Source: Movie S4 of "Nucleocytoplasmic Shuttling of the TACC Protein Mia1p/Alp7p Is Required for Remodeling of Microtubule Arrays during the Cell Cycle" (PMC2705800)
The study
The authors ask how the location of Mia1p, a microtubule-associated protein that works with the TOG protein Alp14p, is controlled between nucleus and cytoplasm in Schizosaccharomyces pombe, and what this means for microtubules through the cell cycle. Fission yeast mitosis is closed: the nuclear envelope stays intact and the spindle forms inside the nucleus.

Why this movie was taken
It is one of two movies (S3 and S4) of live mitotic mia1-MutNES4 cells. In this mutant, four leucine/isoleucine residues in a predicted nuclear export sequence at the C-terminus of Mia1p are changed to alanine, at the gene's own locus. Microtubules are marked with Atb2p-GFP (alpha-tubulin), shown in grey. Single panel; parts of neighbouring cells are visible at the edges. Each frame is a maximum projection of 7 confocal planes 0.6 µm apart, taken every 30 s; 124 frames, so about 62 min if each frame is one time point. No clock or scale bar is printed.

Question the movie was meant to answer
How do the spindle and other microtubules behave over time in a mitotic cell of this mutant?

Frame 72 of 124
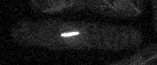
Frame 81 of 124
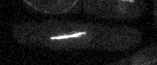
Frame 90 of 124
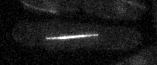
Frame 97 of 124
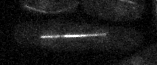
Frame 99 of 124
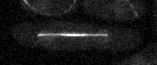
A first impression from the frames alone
One nearly constant elongation rate from about 1.6 µm to about 9 µm, despite falling microtubule mass. Length rises almost linearly from frame 71 to 107, near 0.4 µm/min if the cell is 14 µm long, then slows sharply by 113–116. There is no metaphase plateau and no clear slow-to-fast transition, although wild-type fission yeast normally has one. The rate hardly changes while the bundle goes from thick bar to thin strand. Inference: speed may be set by a per-microtubule limit such as motor velocity or plus-end growth, not by the number of microtubules sharing the load.

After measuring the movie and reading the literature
Dividing yeast spindle lengthens at steady speed
In the one mutant yeast cell filmed to the end, the spindle lengthens at a speed steady to within about 10% for about 18 minutes while its middle thins, which is how normal yeast spindles are already reported to behave, and the source paper plots the same slow rise.

What could not be tested comes first. There is no pole or chromosome marker, no wild-type mitotic movie, no photobleaching and no motor signal, so neither anaphase identity nor mechanism is shown. The evidence is one completed elongation in one cell. The only other mitotic movie, S3, does not repeat it: its spindle lengthens at 0.86, then about 0.3 px per frame, then splits and collapses.

In fission yeast anaphase B, motors at the midzone slide microtubules apart and the spindle lengthens until it breaks down. The first reader saw one constant rate in a mia1-MutNES4 cell, thought a phase change was missing, and proposed a per-microtubule speed limit.

Seen: length rises 1.82±0.01 px per frame from frame 71 to 107 and slows at 108 to 0.71. Three end definitions agree on 1.80-1.83. A straight line is preferred in 9 of 12 fits; the other 3 favour changes of about 10-15% that disagree in sign. Simulation shows a 10% slower start would usually be missed. The safe statement is steady to about 10%, at 0.39-0.49 µm/min for an assumed pixel size.

Two parts of the description fail. Total spindle signal does not fall for most of the rise: it climbs 1.8-fold to about frame 90, is level to about 102, then drops, by a fit that recovers simulated clipped bundles. Only the middle thins, about 2.5-fold. And some 34 minutes of short, bent or compact spindle precede elongation, so the straight line is only the last phase.

The source paper already plots a mutant spindle rising nearly straight to a plateau, slower than wild type (Fig. 3E). Against my reading, its wild-type trace is not a clean line and both traces start slowly, unlike this cell. Figs 4, 5 and S1 add no length data. The nearest paper opened, PMC9018073, states that elongation speed remains constant throughout wild-type anaphase B although growth slows by about 60%; PMC4290452 reports microtubules lost during elongation at constant total polymer, which the early rise here does not match.

The proposed mechanism is untested and its premise is partly wrong. Klp9 dose sets speed, and constant speed despite slowing growth weighs against a plus-end limit. A speed independent of microtubule number is not excluded.

What is left is small: elongation starting at full speed from a compact body, in 1 of 2 cells, with tilt not excluded. I rate the finding already known, of low interest.

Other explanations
1) A per-microtubule speed limit (first reader): untested; about 20% as a partial truth. For: speed steady while mid-spindle signal falls about 2.5-fold. Against: total signal rises or holds to about frame 102, and the mid signal is level from 78 to 92; Klp9 molecule number sets speed (PMC6391065); speed stays constant while growth speed falls about 60% (PMC9018073), which weighs against a plus-end limit in wild type. These concern motor dose and growth, so a limit independent of microtubule number is not excluded.
2) Mutant-specific loss of phases: about 8%. Against: 34 min of short spindle precede elongation; Fig. 3E wild type also has no plateau within its plotted window. For: both Fig. 3E traces start slowly and this cell does not (2.50±0.53 px/frame at 69-73).
3) Tilt hides a slow start or plateau: about 25% for frames 57-71, where the bar turns between frames and length steps 13 to 19 px at 69-70; unlikely for 78-107.
4) Clipping makes the thinning: about 10%. The fit recovers simulated clipped mass, and thinning continues after frame 92 with at most 17% of core pixels clipped. Non-linear display scaling remains unchecked.

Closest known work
Nearest: PMC9018073 (opened): wild-type S. pombe, elongation speed remains constant throughout anaphase B while growth speed falls about 60%. Same: one speed. Differs: wild type, pole marker, many cells.
PMC4290452 (opened): ten microtubules at anaphase B entry, six at the end, total polymer about constant. Same: thinning. Differs: no early rise in mass.
PMC6391065 (opened): three phases; Klp9 number determines anaphase B speed.
PMC8205488 (opened): Klp9 sets sliding and growth; alp7 or alp14 deletion slows bundle growth in monopolar anaphase B spindles.
PMC4294777 (opened): alp7-LA6 delays mitosis and starts anaphase B before anaphase A ends; no constant-rate claim in the passages read.
PMC2705800 (source, opened): plots the slower rise.
Left as new: only that one mia1-MutNES4 cell also keeps a steady speed, and starts it from a compact spindle; neither is established beyond that cell.

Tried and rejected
Fixed-threshold lengths lie within about 1-3 px of the adaptive trace to frame 107, then fail on the faint spindle; kept only as a robustness test. First fitting script failed on syntax, rerun as a check. Raw summed signal gave the same rise then fall but is clipped, so a censored fit was used and checked on simulated clipped bundles. Slow-start simulation limits what the line fit can exclude. Frames 118-124 unused: tracking fails as the spindle breaks up. Matching Fig. 3E to this cell left undecided. Earlier wording 'no curvature' was withdrawn after a check, and the probability for the best reading lowered from 90% to 80%.

